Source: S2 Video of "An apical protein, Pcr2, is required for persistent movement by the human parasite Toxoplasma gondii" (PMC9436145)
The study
The authors identify Pcr2, a protein of the preconoidal region at the parasite's apical end, delete its gene, and test what it does in invasion, replication, egress (exit from the host cell) and movement.

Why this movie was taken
It is the egress assay. Parasites had grown for about 35-40 h inside cultured host cells (HFF or BS-C-1; which one is not stated for this movie). The calcium ionophore A23187 (5 µM), used to induce egress, was added at the start. Four panels: WT (RHΔhxΔku80 parental line), top left; mE-Pcr2 KI (mEmeraldFP-Pcr2 replacing the endogenous gene), top right; pcr2 KO (Pcr2 deleted), bottom left; Comp (knockout with the Pcr2 construct put back), bottom right. Greyscale transmitted light, apparently DIC; no fluorescence is shown. Imaged at 37°C. The printed clock, read as min:s, runs from 00:02 to 10:00; the caption gives 1 s intervals, but the file's 300 frames suggest about 2 s per frame. Scale bar 5 µm.

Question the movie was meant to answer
How do intracellular parasites and their host cells behave after ionophore treatment, and does this differ among the four lines?

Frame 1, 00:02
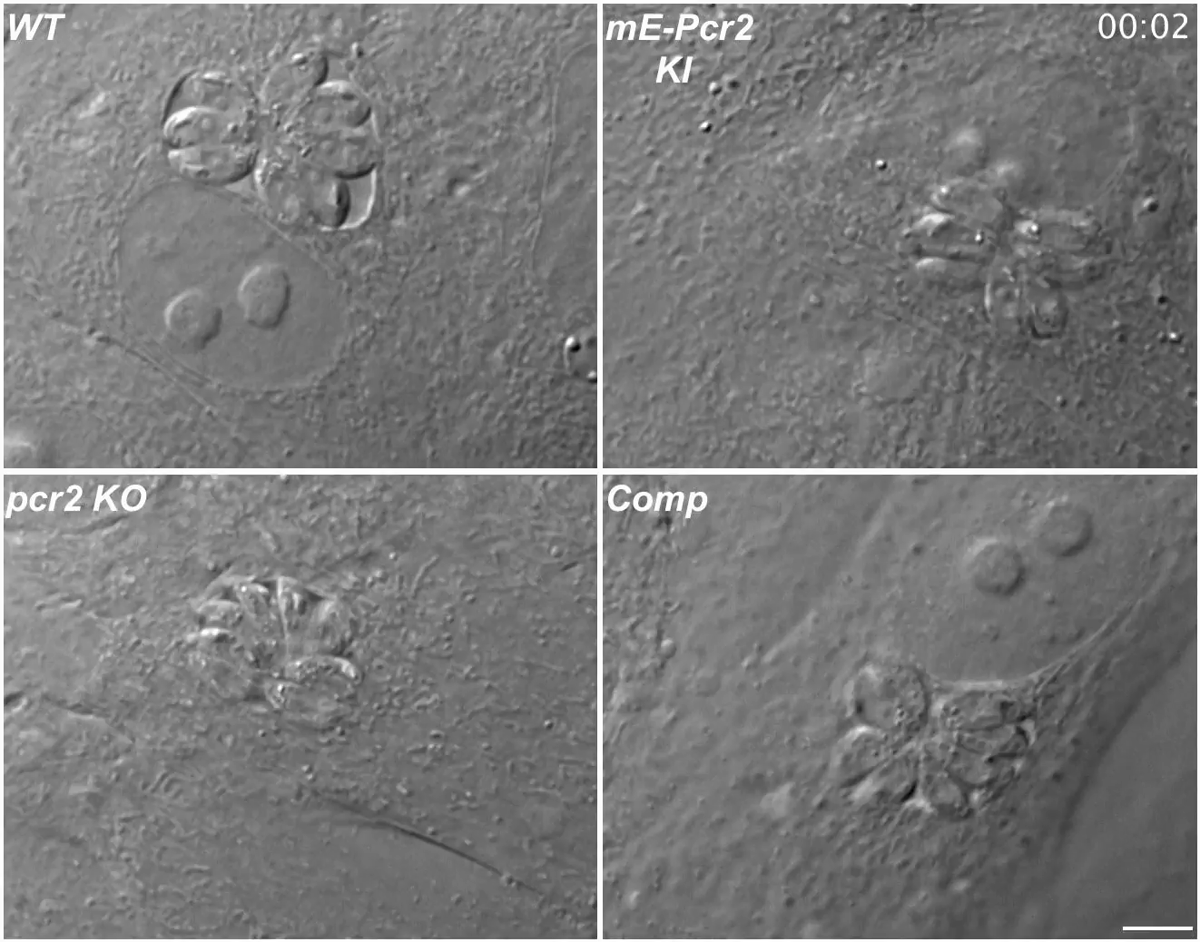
Each panel shows one parasitophorous vacuole inside a host cell, holding *Toxoplasma* tachyzoites that arose by repeated internal division of, most likely, a single invader. The sisters are arranged as rosettes, wedge-shaped cells radiating from a granular centre, probably the residual body that links their basal ends; their apical ends would then face outward. In the WT, knock-in and Comp panels the vacuole lies against or beside a host nucleus with prominent nucleoli, and the surrounding cytoplasm is full of intact organelles.

From other work, egress begins when parasite calcium rises. Micronemes then secrete adhesins and the perforin-like protein PLP1, which helps permeabilise the vacuole membrane, while the conoid protrudes and actin-myosin motility drives the parasites out. A23187 forces the calcium rise, bypassing natural triggers, so the assay tests everything downstream of it. Pcr2 sits at the apical tip, where the preconoidal region is thought to help launch actin-based movement, so its loss could affect secretion, motility or both.

At 00:02 the system is still at rest: all four rosettes are compact and no parasite is outside its vacuole. The knockout also forms a rosette, so without Pcr2 the parasites can still invade and divide, though one vacuole says nothing about how efficiently.

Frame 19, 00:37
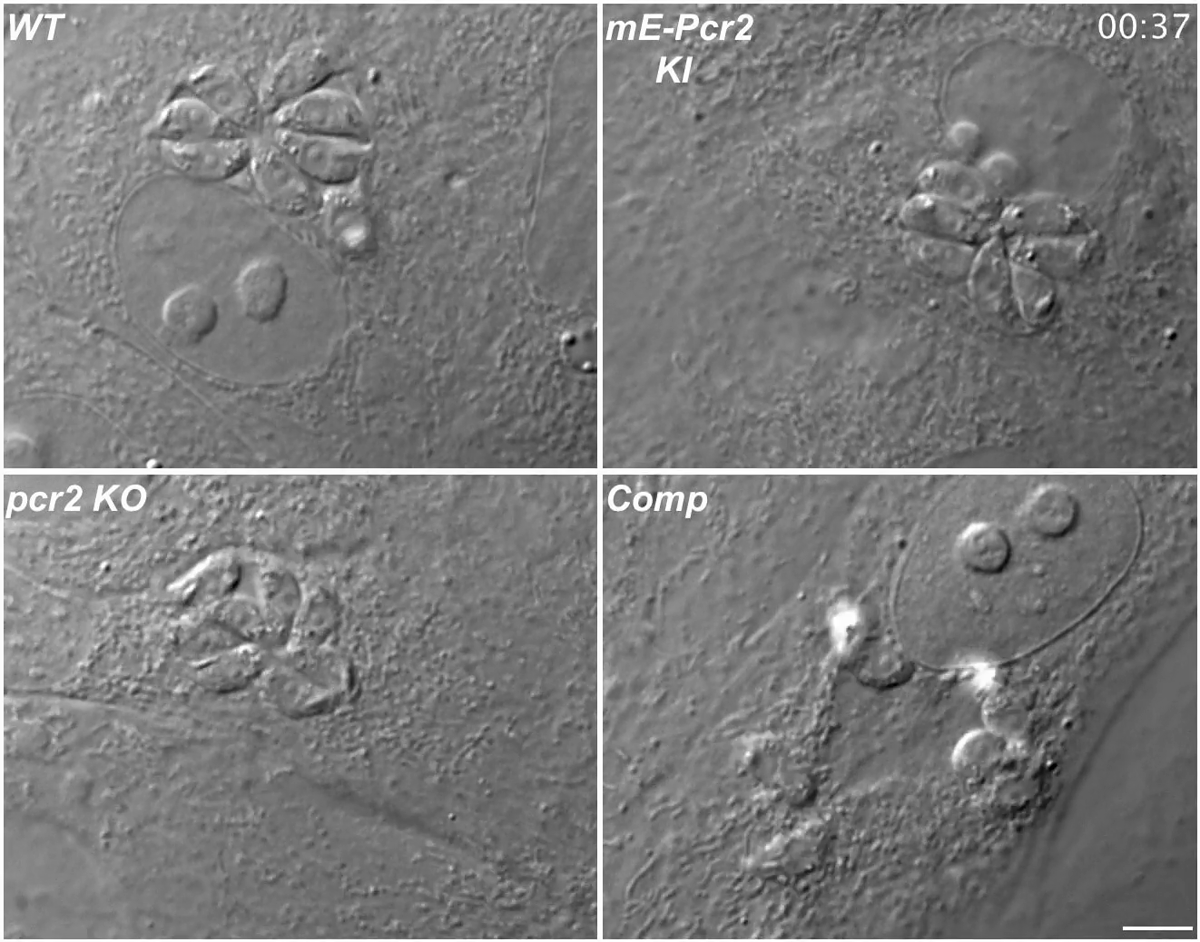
The ionophore has triggered egress, and the Comp parasites respond first. Their rosette holds until about 00:25, has broken apart by 00:32, and by 00:37 its members have moved several micrometres outward in different directions, leaving an organelle-poor space where the vacuole was. Such fast, divergent dispersal points to active motility rather than passive spilling, and fits apical ends facing outward. The half-minute delay probably covers calcium rise, microneme secretion and motor activation.

WT is just starting: the clear pocket at one edge of its vacuole has closed, and one parasite is pushing out beside the host nucleus while its sisters stay in place. The knock-in rosette remains compact.

The knockout parasites have shifted and reoriented but stay clustered. This may be early motility, so they are probably not blind to calcium, although focus changes complicate the reading. With the knock-in also still inside, it is too early to call a mutant delay.

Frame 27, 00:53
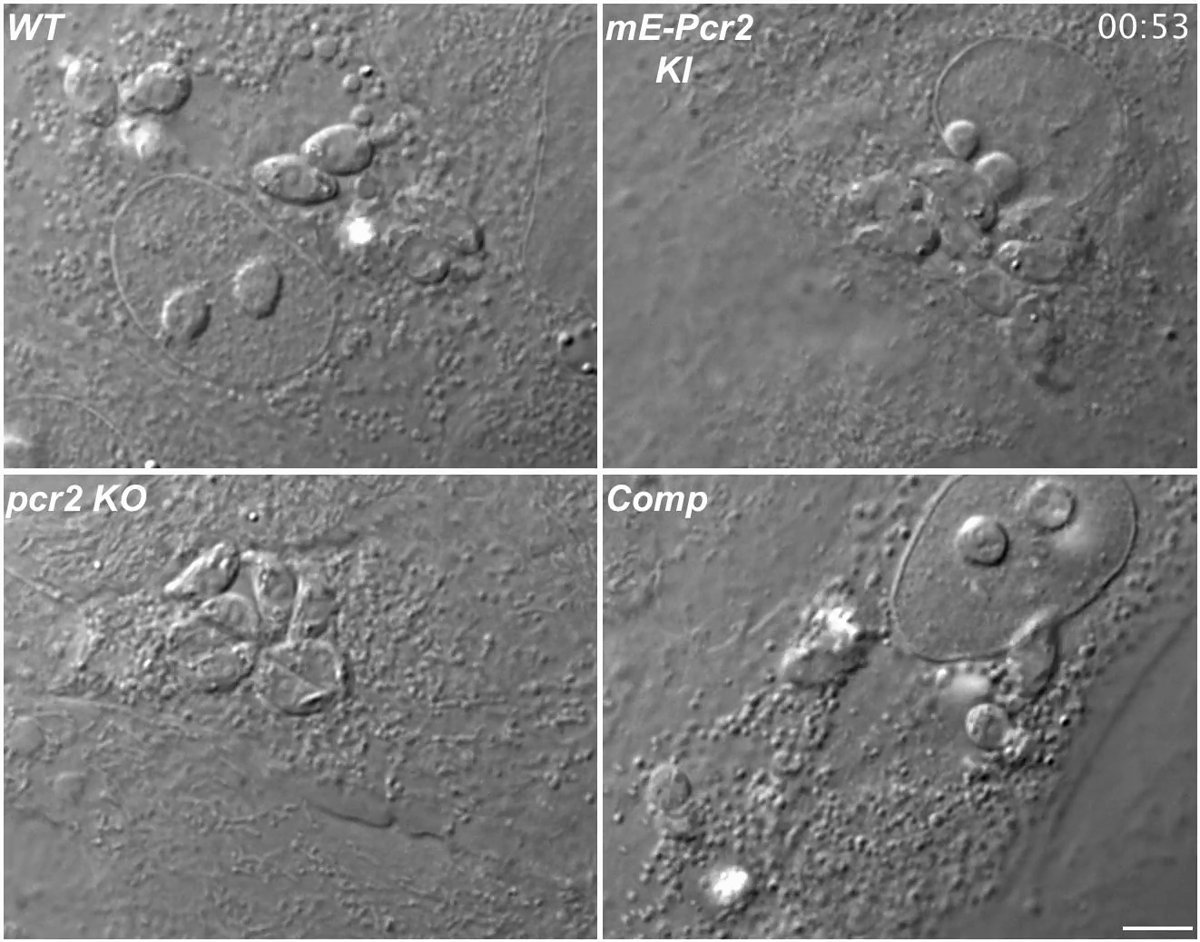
All three lines carrying Pcr2 have now broken out of their rosettes, while the knockout has not. The WT sisters hold together until about 00:40, then separate by 00:43 and keep spreading beside the host nucleus. The knock-in follows: one parasite pushes outward at about 00:45-00:47 and the rosette is disrupted by 00:51, though its members have not gone far. A delay followed by collective release within seconds suggests that the sisters share a trigger, probably a calcium and secretion threshold. In Comp, one parasite moves to the nuclear margin, consistent with continuing motility.

The WT and Comp host cells are also failing: threadlike organelles, probably mitochondria, become round granules, and the smooth nucleus turns grainy, in WT from 00:37 to 00:43, within seconds of its breakout. The Comp nucleus changed about ten seconds earlier, again with its own breakout, and the knock-in nucleus only starts at about 00:50. Ionophore reached all three cells at the start, so this matching order points to membrane damage by the parasites, with ionophore-driven calcium entry perhaps contributing. The knockout's host also turns granular beside the vacuole by about 00:50, keeping some threads farther away.

The knockout parasites stay clustered with little net movement. This now looks like a dispersal delay, but one vacuole cannot separate defective motility from defective secretion.

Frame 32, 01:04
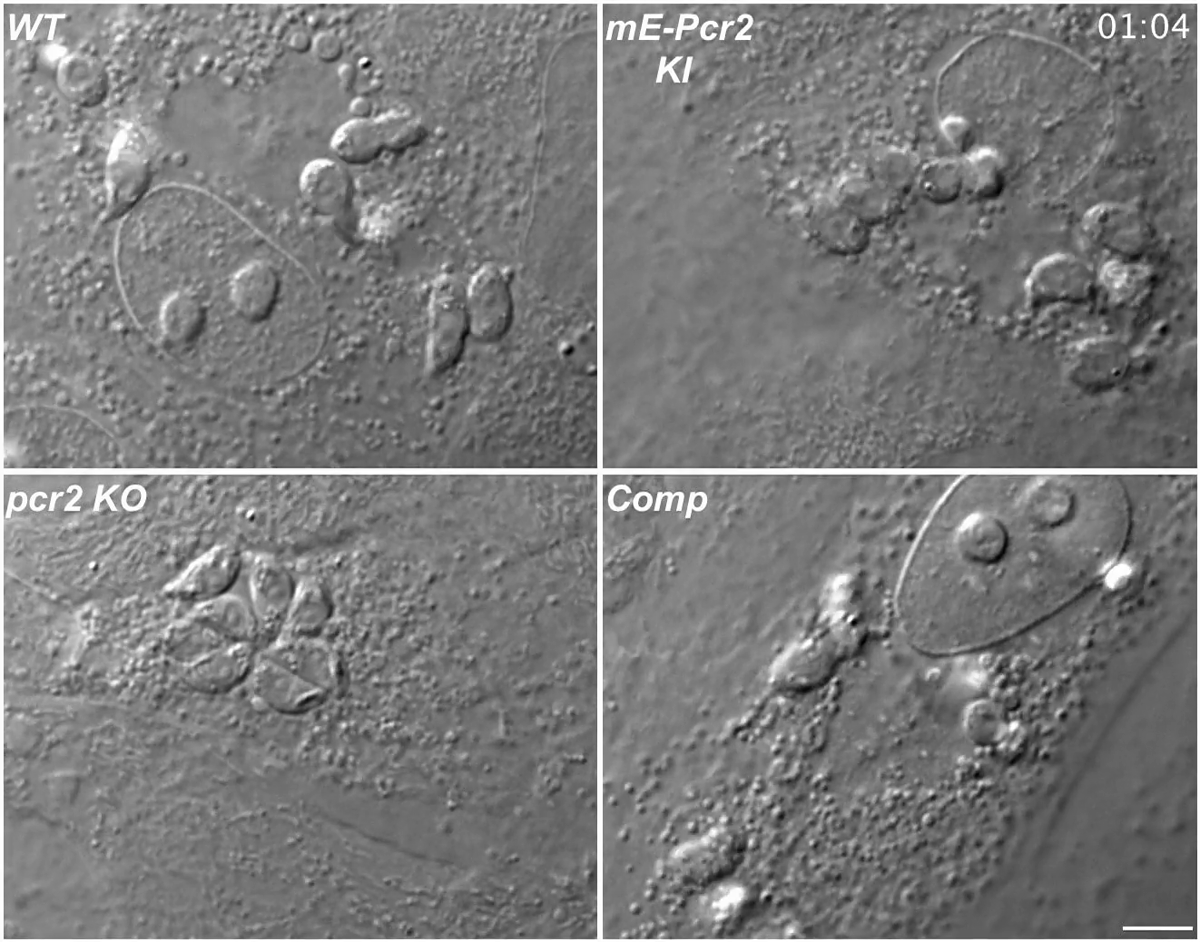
The parasites carrying Pcr2 are now travelling through host cytoplasm under their own power. In Comp, the parasite at the nucleus presses a dent into its edge, slides along it, and by 01:02 has reached the far side, where the outline is smooth again. It covers roughly 8 µm in about 9 s, near 1 µm/s, which fits actin-myosin gliding strong enough to deform a nucleus. It then probably tips out of the focal plane.

The knock-in sisters, which had barely dispersed, split into clusters, one moving several micrometres away and leaving granular cytoplasm between them. In WT, a pair moves farther from the old vacuole and another parasite reaches the nuclear margin.

The knockout parasites hold the same positions and orientations, so their earlier shifting has not become sustained propulsion. Threadlike organelles look fewer in their host, although focus also changed; if real, ionophore or secreted parasite factors could be acting without dispersal.

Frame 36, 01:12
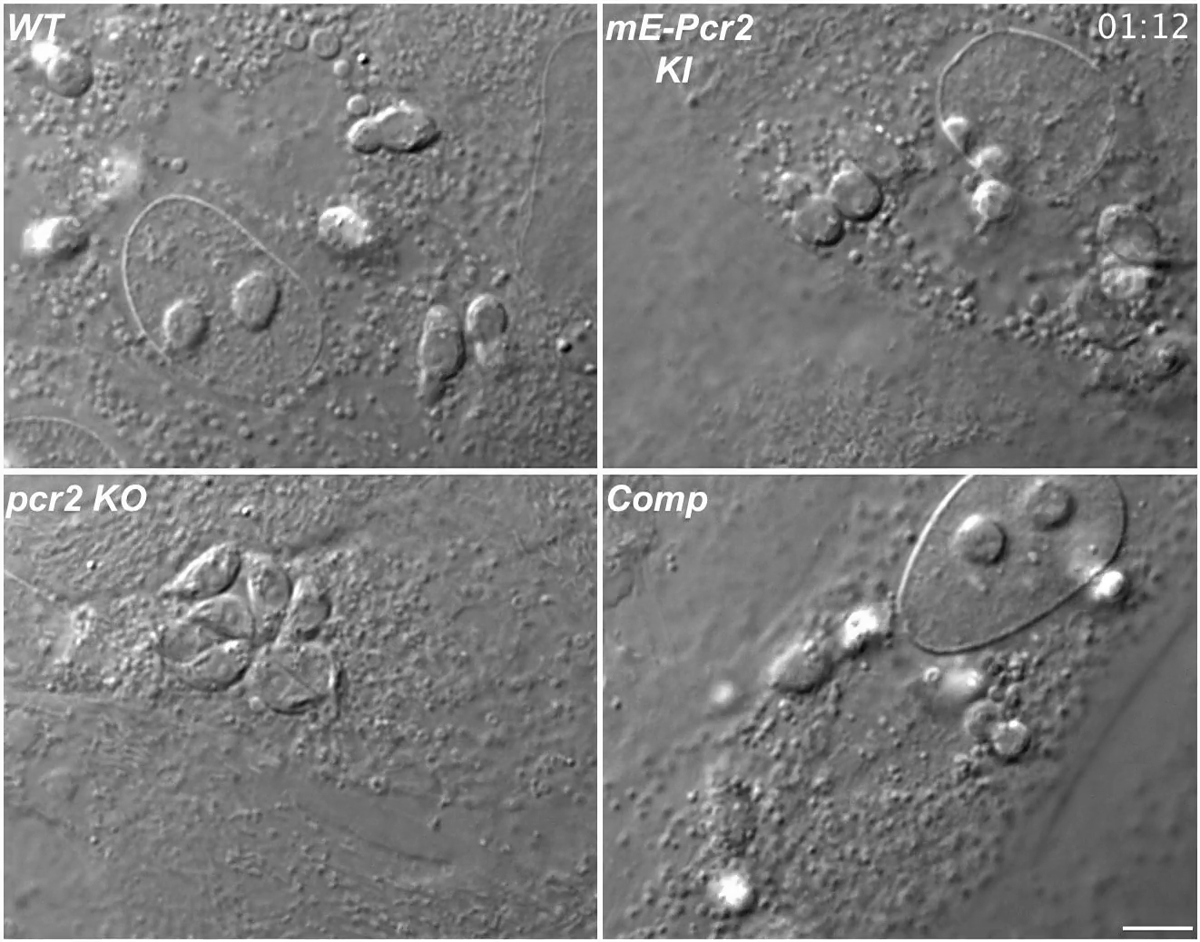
The Pcr2-carrying parasites keep moving away from their vacuole sites, and several WT parasites now take on a narrow waist. The one above the nucleus is two-lobed, with one lobe growing as the other shrinks, and both cells of the pair farther out are pinched, with a fresh lobe enlarging beyond the pinch. A body flowing past a fixed ring like this is probably squeezing through a small opening, perhaps in the host's surface membrane, under motor force.

The clearest free run is also in WT: the parasite at the nuclear margin turns away and travels about 7 µm in 8 s, close to the Comp parasite's earlier speed, so sustained propulsion is not peculiar to one line.

In the knock-in, a bent parasite straightens to an oval, then pushes through the granules and largely leaves focus; its lower neighbour follows late in the interval. Some WT and Comp parasites shrink to compact, bright profiles, probably because they stand on end or leave the focal plane. The Comp parasite beside the nucleus has nearly stopped, so motility is intermittent.

The knockout sisters stay in place, strengthening the contrast in sustained movement, though their early repositioning still argues against complete unresponsiveness.

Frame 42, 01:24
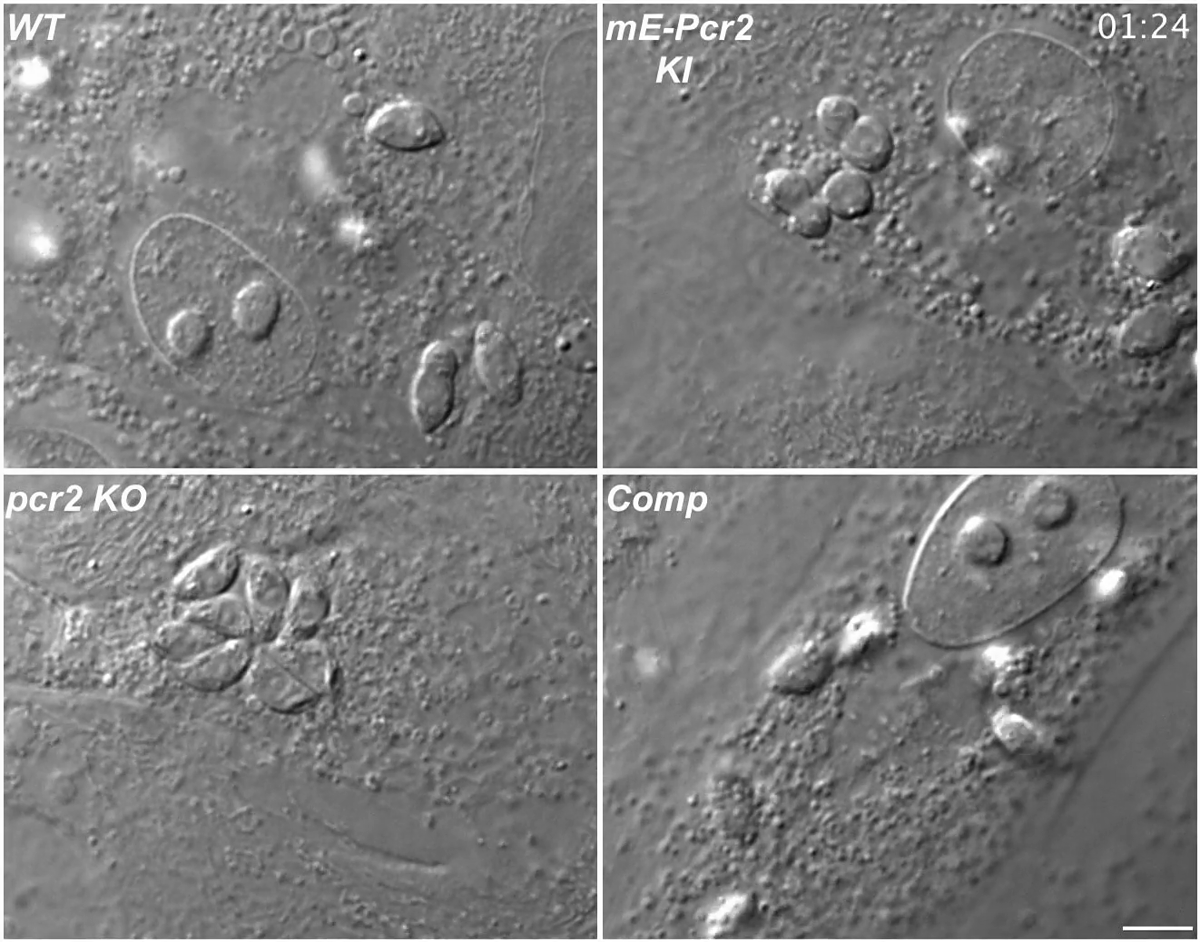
The Pcr2-carrying parasites are squeezing through narrow openings, in WT and now in the knock-in. In WT, the trailing lobe of the upper parasite is drawn up until a single smooth oval remains by 01:22, and in the lower pair the waists shift toward the rear as more of each body passes. In the knock-in, three rounded parasites lie near one another among the granules, and a second lobe swells out of two of them between about 01:18 and 01:24. Each paired profile is therefore probably one constricted cell, with its front already beyond the opening and its rear still inside the host.

Other WT parasites blur away, and in Comp a blurred parasite beyond the granular cytoplasm travels about 5 µm farther in 12 s, so it is still propelling itself, probably above or outside the host. On the far side of the knock-in host, another parasite advances through the granules and becomes a clear oval.

The Comp parasite beside the nucleus briefly lengthens, then looks compact again, so it is rocking without travelling. The knockout sisters keep the same places and orientations: ionophore still produces no sustained propulsion in this vacuole.

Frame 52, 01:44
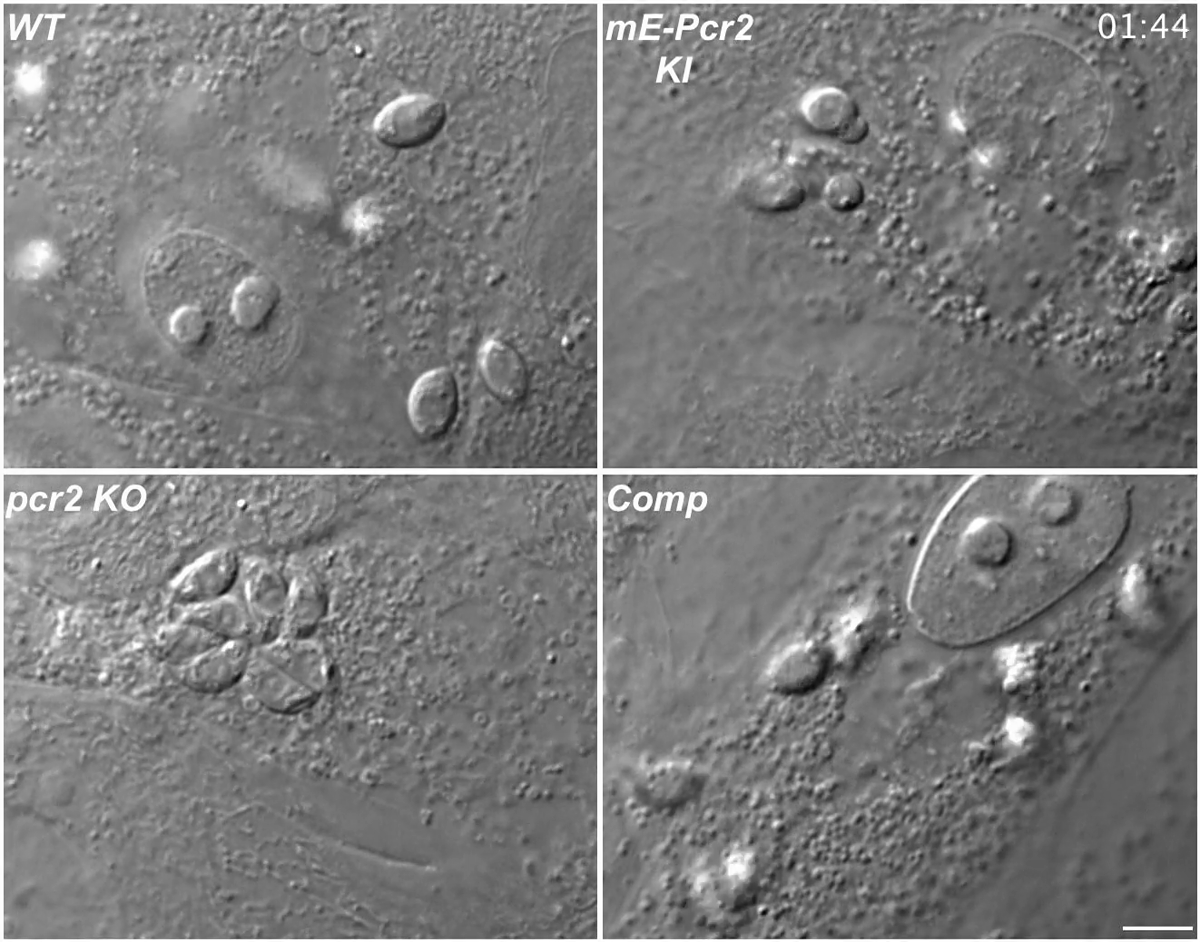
Five parasites carrying Pcr2 are now forcing themselves through constrictions, probably out of their hosts. In the WT pair, the waist slides to the rear of each cell, and by about 01:36 both are smooth ovals. In the knock-in, the upper parasite's trailing lobe dwindles to a small knob, its left neighbour draws in the last of its own by about 01:39, and the third starts to shrink as a pale body extends ahead of it. The whole passage takes roughly 20-35 s, much slower than free gliding, as expected if the opening resists.

In Comp, a parasite hidden beneath the granules slides outward about 5 µm between 01:27 and 01:33, near the earlier ~1 µm/s, then almost stops and blurs. Two others, including the one beside the nucleus, alternate between long and compact profiles without travelling far, so the motor can be active without net displacement. This resembles the upright twirling known from free tachyzoites.

The WT host nucleus has become smaller as well as grainy: while still sharply outlined at 01:24 it was already almost a fifth narrower than at the start, so it is probably condensing in a permeabilised cell. The knockout sisters remain in place in an equally granular host, so this host change does not require parasite dispersal.

